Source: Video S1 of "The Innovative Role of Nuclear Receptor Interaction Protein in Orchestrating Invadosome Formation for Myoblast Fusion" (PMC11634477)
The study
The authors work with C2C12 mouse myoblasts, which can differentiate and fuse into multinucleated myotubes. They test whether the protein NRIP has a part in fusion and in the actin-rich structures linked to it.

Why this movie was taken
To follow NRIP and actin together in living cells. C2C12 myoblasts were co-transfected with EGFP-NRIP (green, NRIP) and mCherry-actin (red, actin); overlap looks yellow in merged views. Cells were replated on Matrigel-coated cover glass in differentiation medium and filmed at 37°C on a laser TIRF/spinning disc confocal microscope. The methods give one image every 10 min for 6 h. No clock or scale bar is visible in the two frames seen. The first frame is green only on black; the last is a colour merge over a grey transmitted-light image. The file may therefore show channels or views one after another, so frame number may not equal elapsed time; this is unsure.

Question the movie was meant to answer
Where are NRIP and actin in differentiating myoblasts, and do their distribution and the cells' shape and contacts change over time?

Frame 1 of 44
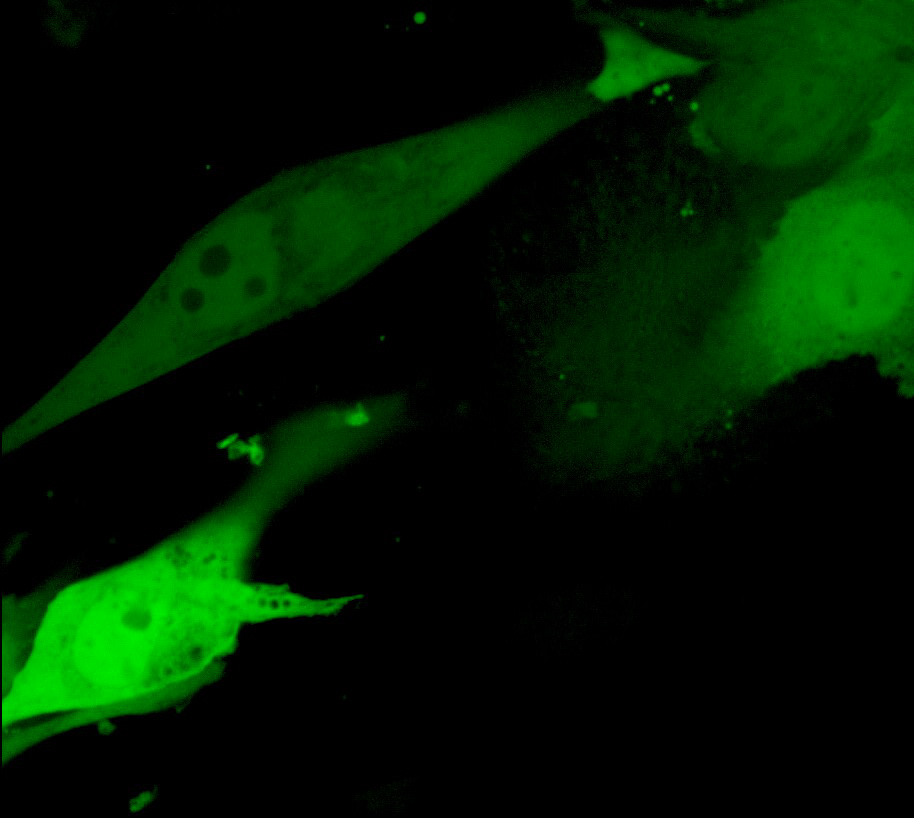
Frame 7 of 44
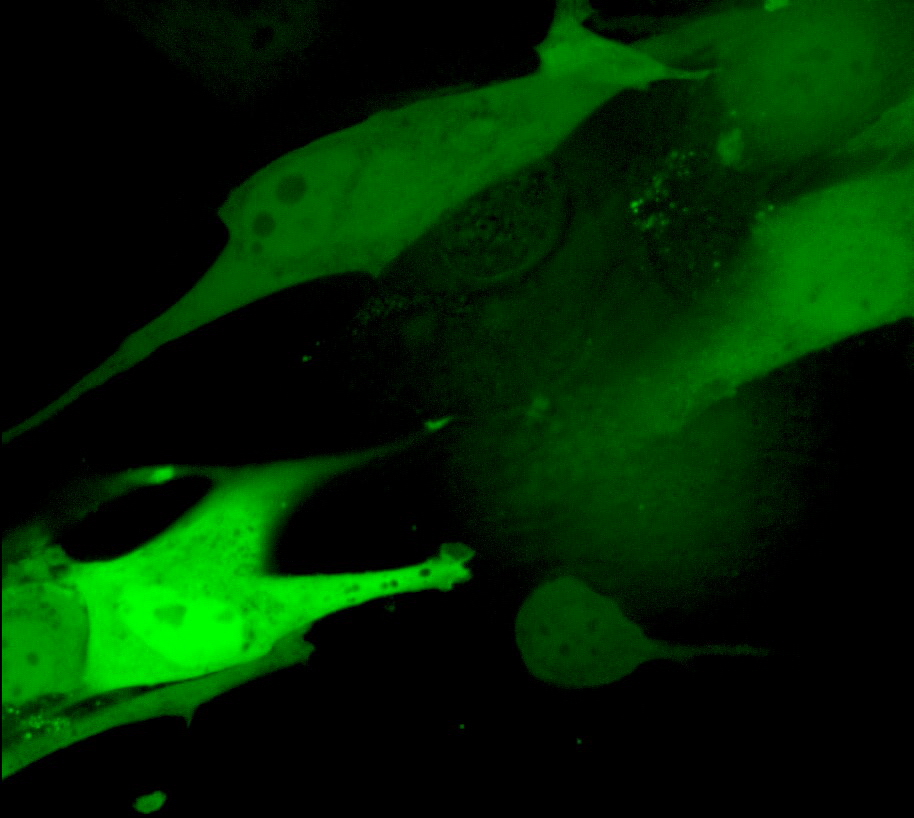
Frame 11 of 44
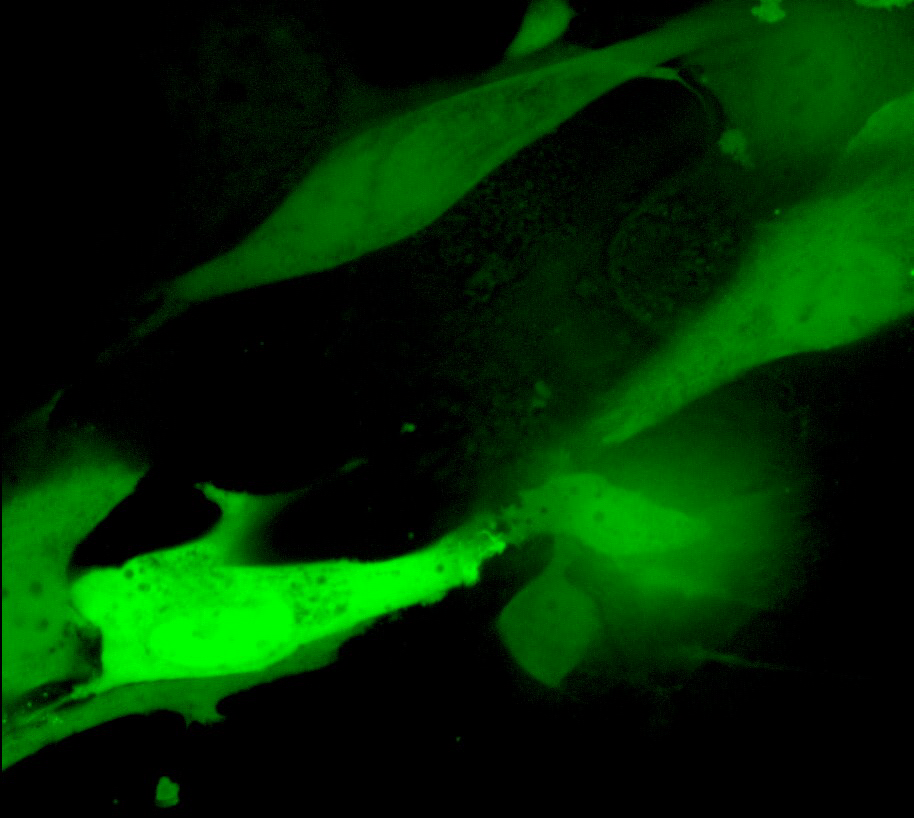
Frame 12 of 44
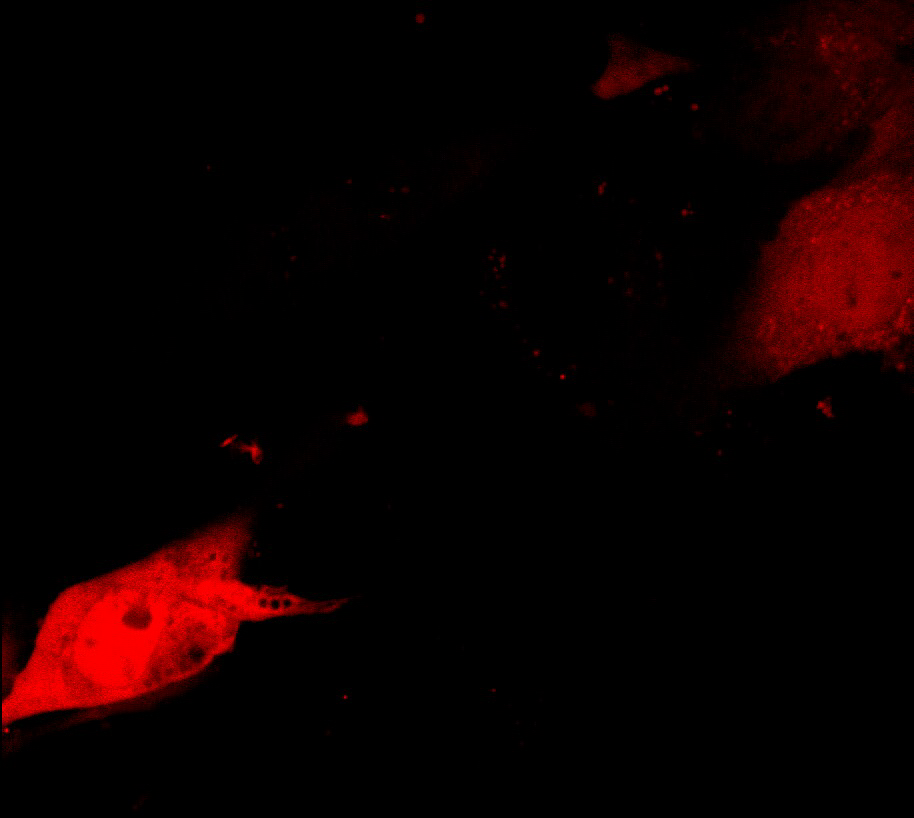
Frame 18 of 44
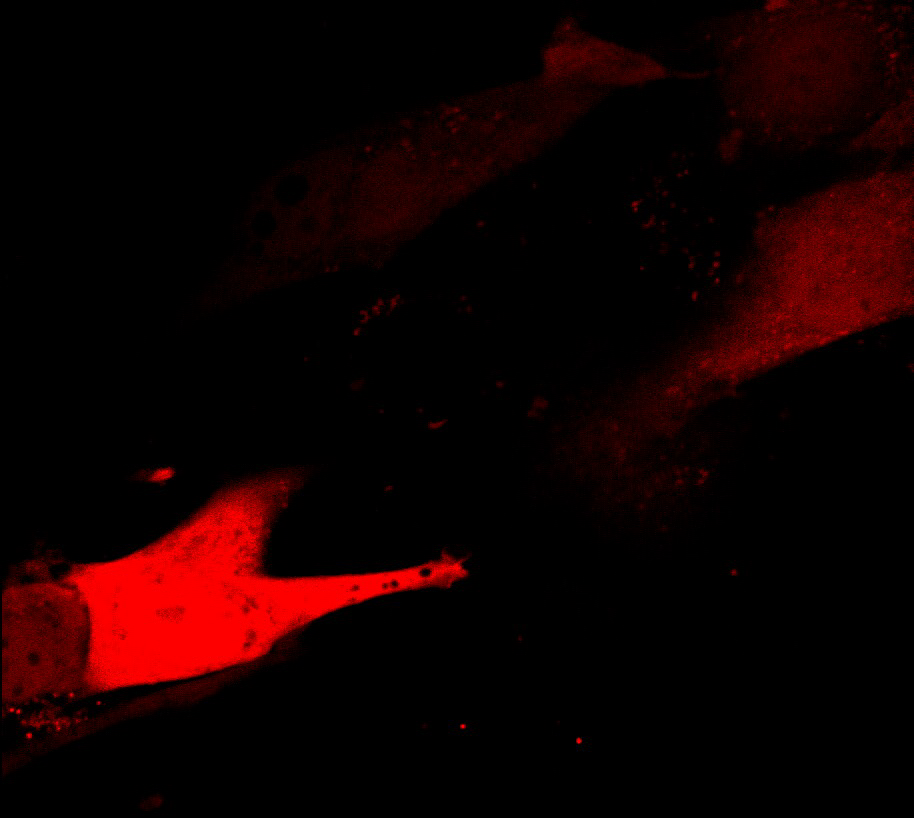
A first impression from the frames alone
Isolated patch of small NRIP- and actin-bearing rings becomes a load-bearing tether, then recoils. The patch first looks detached in the imaged plane, enlarges in frames 2-3 with dark-centred rings in both channels, then compacts. By frames 7-8 it is the bright bead in a strand joining the side arm to the dimmer neighbour's side, and in frame 9 it recoils into a knob. One ring-bearing structure therefore seems to become a mechanical attachment. Podosome- or invadosome-like rings, macropinocytic cups and folded membrane all fit. Inference: it may be the adhesive foot of an arm arching over an unlabelled cell, which would explain its apparent isolation. This is the best place in the movie to look for the invasive structure the study seeks, away from the leading tip.

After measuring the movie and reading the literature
Ruffled patch of a muscle cell compacts, retracts
In one cell of one movie, a ruffled edge full of small dark holes shrinks into a bright bead, is briefly linked to a neighbour and is then drawn back; its red-green balance matches the cell's own arm, and nothing tested shows an invasive foot or a load.

The two strongest claims about this patch, that it is an invasive foot and that it carries load, cannot be tested here: there is no adhesion or invadosome marker, no membrane dye or dextran, and only one image per 10 min. All counts below come from one cell in one movie.

What is seen is a real shape change. A scrap beside the side arm grows from 782 to 3,584 px in frames 1-3 and compacts to 428 px by frame 7. Dark-centred holes, roughly 1.4-3.7 um wide, are counted in 5 of 10 frames, in both colours; the exact number depends on the threshold. None is counted once the patch is a bead. DIC shows folds or vesicles there. The detached look is mostly optical: with gain the scrap joins the blurred arm, which supports the first reader's arching-arm idea. A green strand to the left neighbour is complete only in frame 8 and weak in frame 7; after it is lost, the bead moves back about 11 and then 21 px.

Is it enriched? In 10 of 10 frames its red, at matched green, exceeds that of the same cell's arm by no more than 2 grey levels, and its green is about half that of the body. The paper's invadosomes are about 2.5 times brighter than their surroundings. A large colour difference would have shown, as it does in the right-hand cell (+41 to +49). Against this, a first comparison with a broad body region made the patch redder in 9 of 11 frames; most of that came from a red-poor process in the region, yet small excesses over the upper body remain in frames 6, 9 and 10. Testing the holes as missing cytoplasm was inconclusive, because vacuoles elsewhere scatter widely. Equal enrichment of both proteins in a thin sheet stays possible.

Dark actin centres are the reverse of the actin core of myoblast podosomes. Several holes in one ruffled area is known from macrophages making macropinosomes. The reversal after link loss allows some tension, but recoil of cut lamellae runs at tens of um/min and would be missed.

Figure 4B shows the scrap inside the attacking cell's outline, while its arrows and lengths concern the lower tip; the passages I read do not mention it.

Ordinary folded lamella that compacts and retracts: about 70%, by inference. The novel reading: about 4%. What is left as new is a single unremarked example of a known kind.

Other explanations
1) Podosome/invadosome cluster as adhesive foot, about 8%. For: actin and NRIP present, in focus, Matrigel. Against: myoblast podosomes have an actin core with partners around it, while actin here is dark in the centre; no red excess over the arm in 10 of 10 frames and dimmer than the body. No marker; a rosette with equal enrichment cannot be excluded.
2) Tether under meaningful tension, about 15-20%, compatible with the best explanation. For: bead moves left about 36 px over frames 3-8 and reverses just after the link is lost (1 of 1 event). Against: link complete in 1 frame; second return step larger than the first; laser-cut lamellae of fly cells recoil at tens of um/min, unresolvable at 10 min.
3) Migrasome/retraction-fibre bead, about 8%. For: beads at 2 places. Against: began as a broad sheet and was pulled back.
4) Focus change alone, about 5%. Drift up to about 10 px in DIC between frames 2 and 3 and the arm's changing blur probably exaggerate area and isolation. Against: coordinated shape change in three views.
5) Debris, <3%: joins the arm and shares its colour relation.

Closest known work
Nearest opened: PMC8355319: one ruffle area produces several macropinosomes of various sizes. Same: a folded patch with several holes. Differs: macrophages, volumes every 5-10 s, uptake shown; no cell-cell strand. What is left as new: only that such a patch ends as a bead at a brief myoblast contact, n = 1, mechanism untested.
PMC4179697 (opened, 25): ruffles curl into cups; macropinosomes 0.2-5 um; review, same size range.
PMC2572840 (opened, 19, 31): myoblast podosomes with actin core, phorbol-stimulated; opposite polarity.
PMC12854672 (opened, 26): actin/Arp2 invasive fingers, 422 nm long; much smaller.
PMC4398973 (opened, 30): tension and recoil on separation of colliding fly blood cells, in seconds.
PMC11634477 (source, opened): same patch, unremarked in passages read.
PMC11473597, PMC7617726 (openings only, 20): migrasomes on retraction fibres, left behind.

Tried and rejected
A plain red/green ratio rises with brightness everywhere (0.38-0.61 in the patch), so matched-green comparison was used. Straight-line gap profiles crossed the open hole in frames 6-9; replaced by connectivity. Matched-green with a broad body box seemed to show patch excess; split by region in a check, because it mixed in a red-poor process. Vacuoles elsewhere as a hole control were too scattered to use. Ownership of the left strand is unresolved: its red (5-7 at green 60-80) is below both candidate cells in all 4 frames measured. Tip position in frame 11 is unusable. Searches on myoblast macropinocytosis/ruffles and NRIP at podosomes found no matching report besides the source.

